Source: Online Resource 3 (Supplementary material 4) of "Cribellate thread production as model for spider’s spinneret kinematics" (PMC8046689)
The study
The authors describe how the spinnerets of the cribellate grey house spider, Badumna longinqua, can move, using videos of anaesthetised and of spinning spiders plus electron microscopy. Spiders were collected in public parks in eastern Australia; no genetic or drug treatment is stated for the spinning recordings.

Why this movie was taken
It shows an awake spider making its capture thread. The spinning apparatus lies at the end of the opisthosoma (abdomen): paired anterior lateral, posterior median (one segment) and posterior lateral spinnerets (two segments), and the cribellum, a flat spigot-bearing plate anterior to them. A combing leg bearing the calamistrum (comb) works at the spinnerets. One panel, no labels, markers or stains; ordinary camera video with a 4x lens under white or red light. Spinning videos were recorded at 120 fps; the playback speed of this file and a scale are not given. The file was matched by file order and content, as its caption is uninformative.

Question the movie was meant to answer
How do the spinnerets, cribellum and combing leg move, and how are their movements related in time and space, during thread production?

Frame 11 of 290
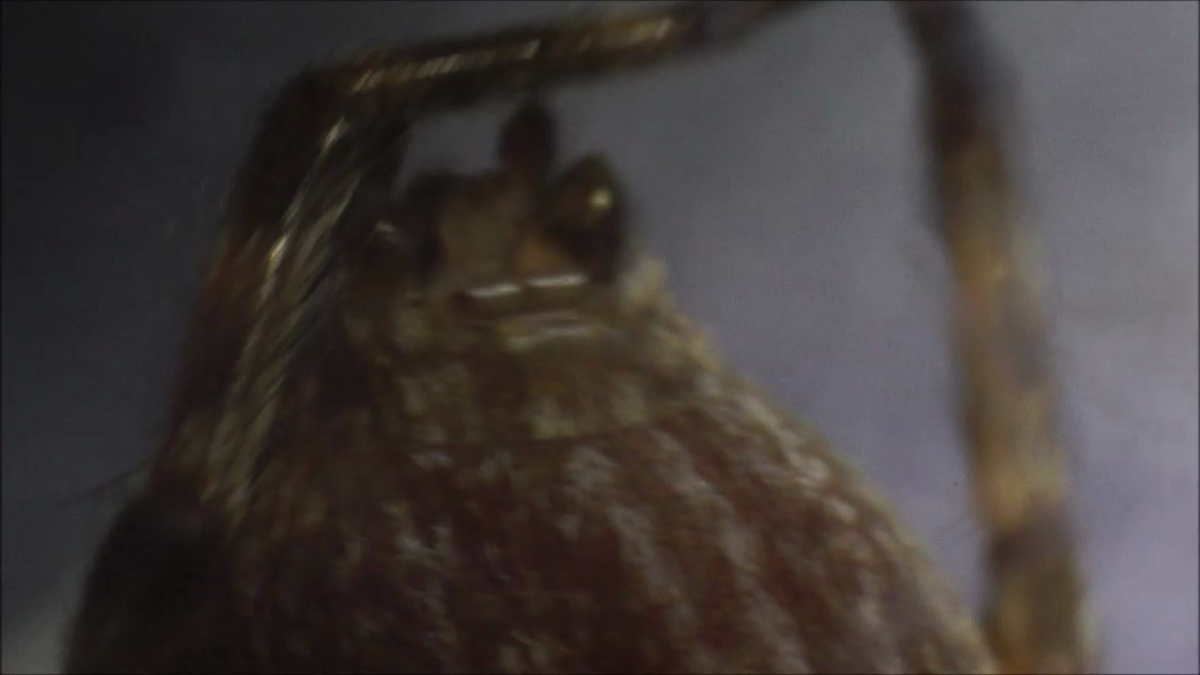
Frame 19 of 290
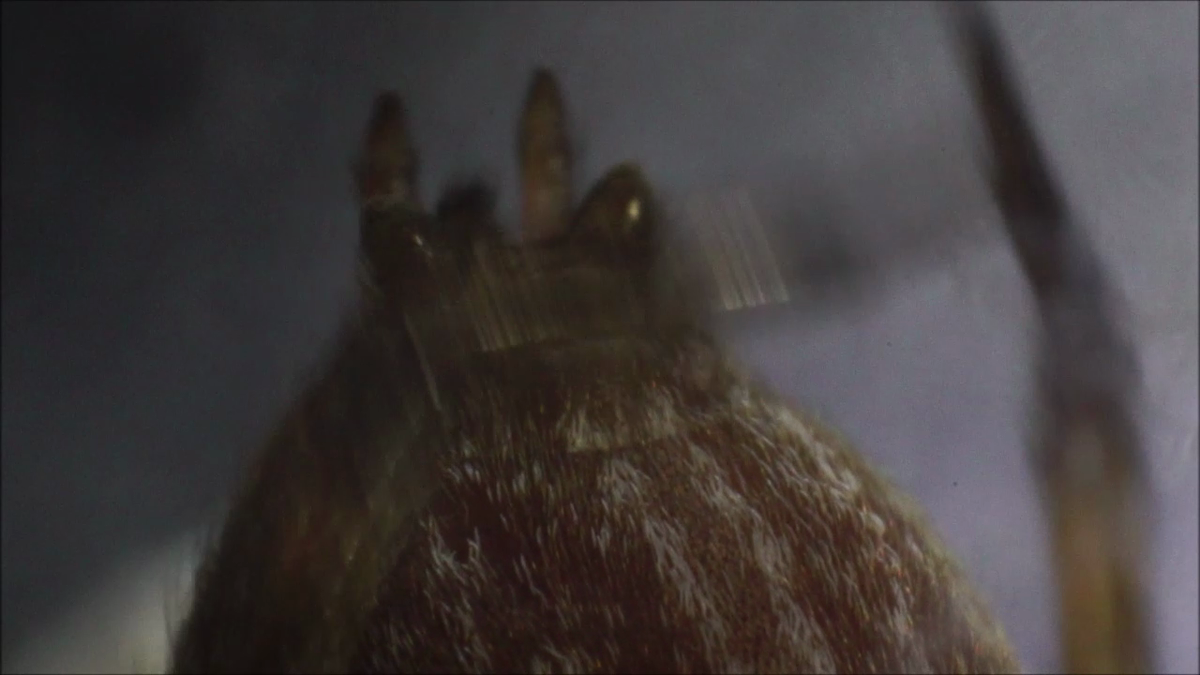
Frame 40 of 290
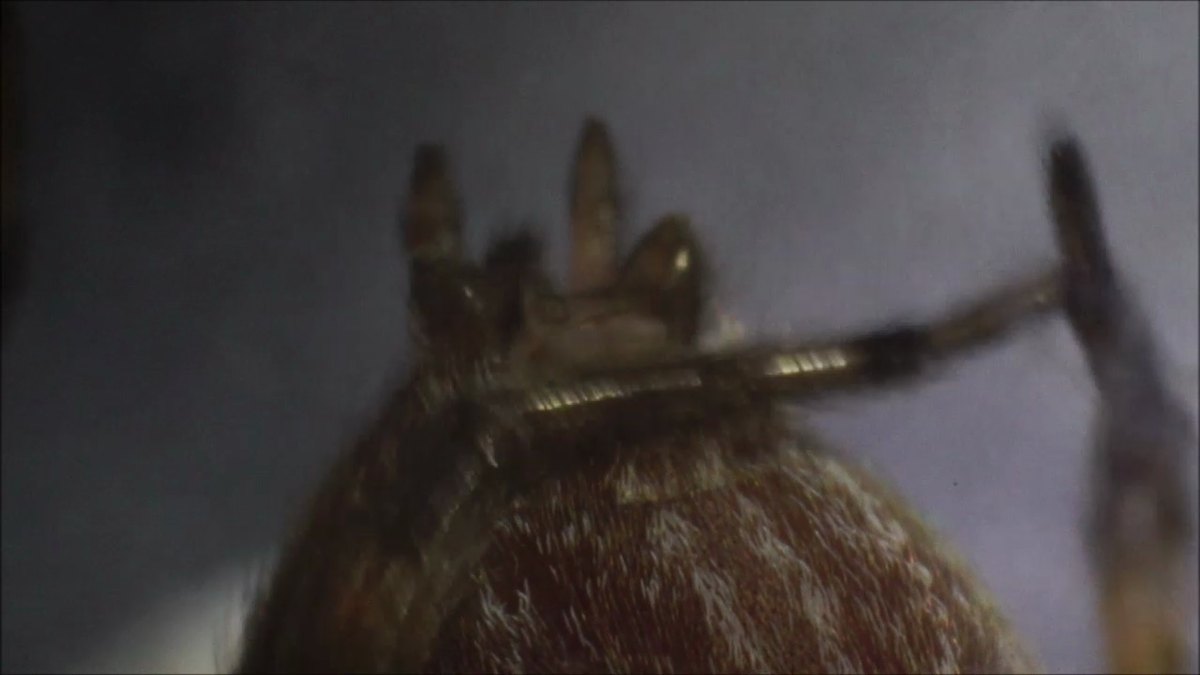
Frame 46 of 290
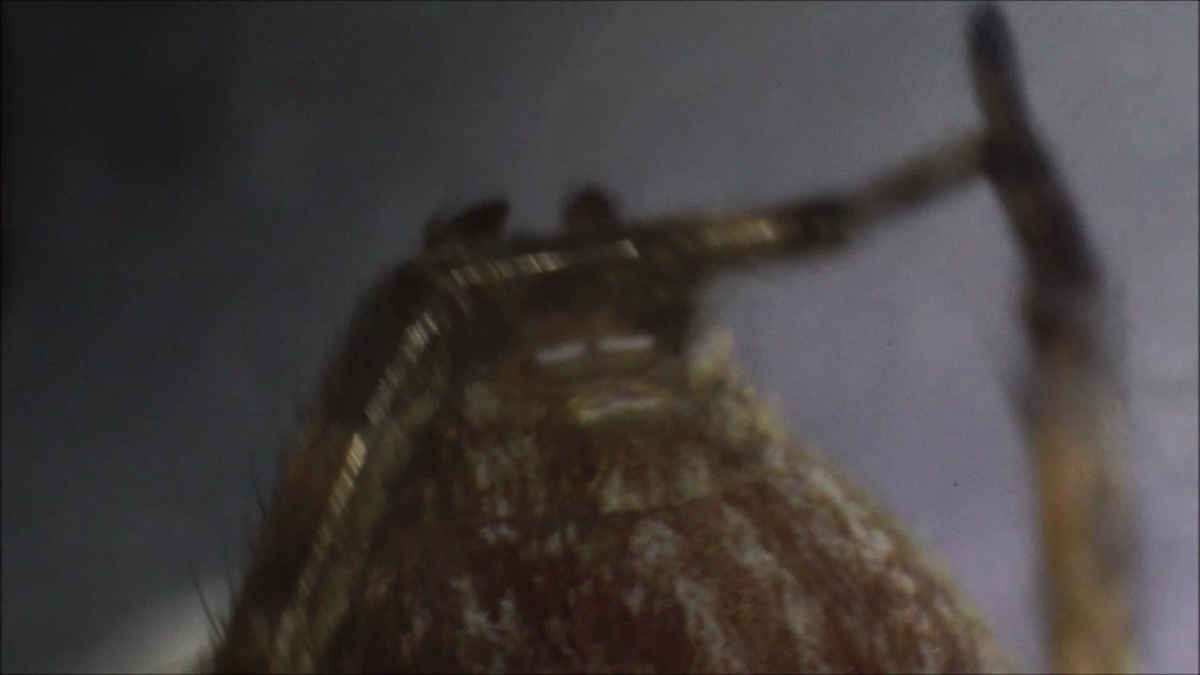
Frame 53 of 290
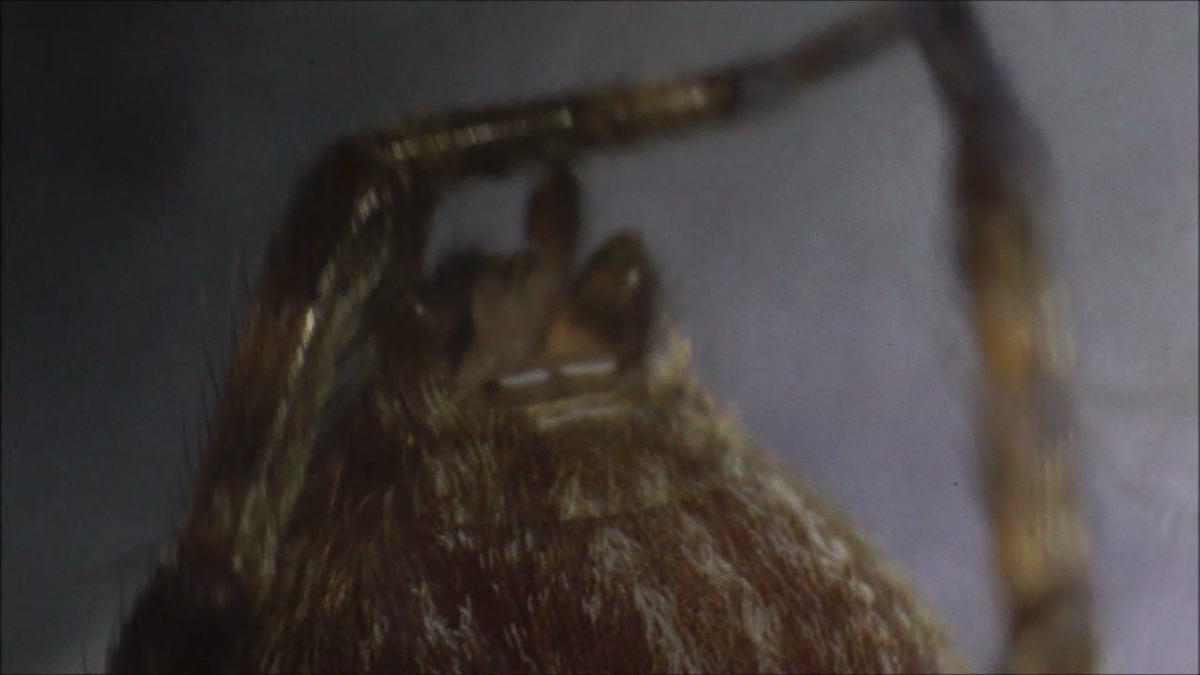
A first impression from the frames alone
The cribellum seems to change posture once per combing stroke. Seen: during the pull the plate is a narrow strip with two glinting bars (34). It is broad, dull and two-lobed when the comb lands in front of it (40), and glints again as the comb clears it (46). The same states recur at 53/58, 199/207 and 265/268, while the fold just in front keeps its glint. Inference: the plate tilts or is pushed out on the abdomen, perhaps facing the comb for its pass and then turning its spigots along the pull. A cribellum that moves actively in phase with the comb would be a working part of the machine, not a passive spigot field.

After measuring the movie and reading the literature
Silk plate turns forward before each comb return
In all 14 combing strokes of one filmed spider, the silk plate changes posture just before the combing leg whips back, a movement the source paper already describes and plots.

What could not be tested comes first. There is one spinning spider, one camera view, no marks on the plate and no muscle recording. The true tilt angle and its cause are therefore open.

A cribellate spider draws thousands of fine fibres from a flat plate, the cribellum, with a comb on its hind leg. The first reader saw the plate glint as two bars during the pull, and turn broad and dull around the comb's return, and asked whether it moves actively.

The observation holds in 14 of 14 strokes. After stabilising on the abdomen, the bars lose half their contrast before the leg starts back every time. My first onset measure included some plate motion, so I repeated it on the leg alone with nine threshold pairs. The plate came first in all 14 strokes at each pair. The mean lead ranged from 2.57 to 4.36 frames, with one 8-9 frame outlier at the strictest leg threshold. The order is firm and the exact lead is not. The fold in front stays within about a pixel and keeps its glint, while the bars slide 18-20 px towards it during the pull. In the frames viewed, the plate then becomes broad and two-lobed before the comb arrives.

In the anaesthetised spider the same two states occur with no comb present, seen by eye; a contrast trace there was inconclusive. Comb contact is thus not needed. Against a purely active reading, the neighbouring spinneret drifts a few pixels the same way, and the plate turns while the leg is slowing, when silk tension may fall. The moment of return is hidden by the leg. I therefore call the posture change well supported, and active drive likely but untested.

The source paper reports the movement. Its text describes a smooth anterior glide at 4.86 mm/s, then a fast upward turn at 18.13 mm/s that directs the spigot fields to anterior. Fig. 5a and b show the glinting and dull plate, the latter 'just before a change' of leg direction, and Fig. 5f plots it. Fig. 3 models the hinges and Fig. 4 the resting anterior spinnerets. Figs 1, 2 and 6 and the one-page supplement add nothing against this. The Discussion claims the bulging as new and proposes muscle or haemolymph pressure. Two related combing papers mention no plate movement in the passages read.

What is left is a count and an approximate lead. The finding is real, but it is the paper's own result, so interest is low.

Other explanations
1. Lighting or leg shadow with a fixed plate. For: the glint returns as the leg clears; no lamp test is possible. Against: loss in 14 of 14 strokes while leg motion is at its lowest, neighbouring fold keeps its glint, bars shift 18-20 px. About 3%.
2. Whole-abdomen tilt or focus change. Against: fold s.d. about 1 px or less, low flat abdomen control. About 2%.
3. Push by comb contact. Against: the change comes first in 14 of 14 strokes; same states with no comb. About 2%.
4. Passive carriage by neighbours or release of silk tension. For: the visible ALS drifts the same way (dy -2.9 to +4.1 px, dx +2.0 to -1.7 px over the pull), the median spinnerets move at the same time, and the leg slows over the frames in which the plate turns (leg motion 8.0 to 1.7), when tension could fall. Against: the ALS shift is well below the bars' 18-20 px; the paper says the ALS rest abducted and the cribellum is not visibly restricted. Not excluded: about 20% as the main cause.

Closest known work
PMC8046689 (source; opened, about characters 9,000-45,000 plus all figures): nearest. Same movie and movement, with velocities and Fig. 5f. Left as new: only the stroke-by-stroke count (14 of 14) and the size of the lead, about 3 frames, which I did not find in the parts read.
PMC6872738 (opened at 'cribellum'): Kukulcania combs at 12.2 Hz with a divided cribellum; passages returned describe no cribellum movement.
PMC4785983 (opened at 'cribellum' and 'abdomen'): combing model in Deinopoidae; passages returned describe no plate tilt.
PMC8276912 (not opened; abstract opening only): Nurscia cribellum structure.
Glatz 1972: known only through the source paper's citation.

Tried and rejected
Leg shadow, whole-abdomen tilt, focus change and comb impact were tested and not supported as causes. The leg-position trace failed when the leg left the strip (constant value 19). The first onset measure mixed plate and leg motion and was replaced by leg-only onset. Bar positions from 3 frames before the flick onward are unreliable and not used. ALS tracking fails under the comb. Glint-episode counting in the anaesthetised movie was inconclusive. Three searches of open papers found no other account of the plate tilting during combing; older, non-open literature was not searched.

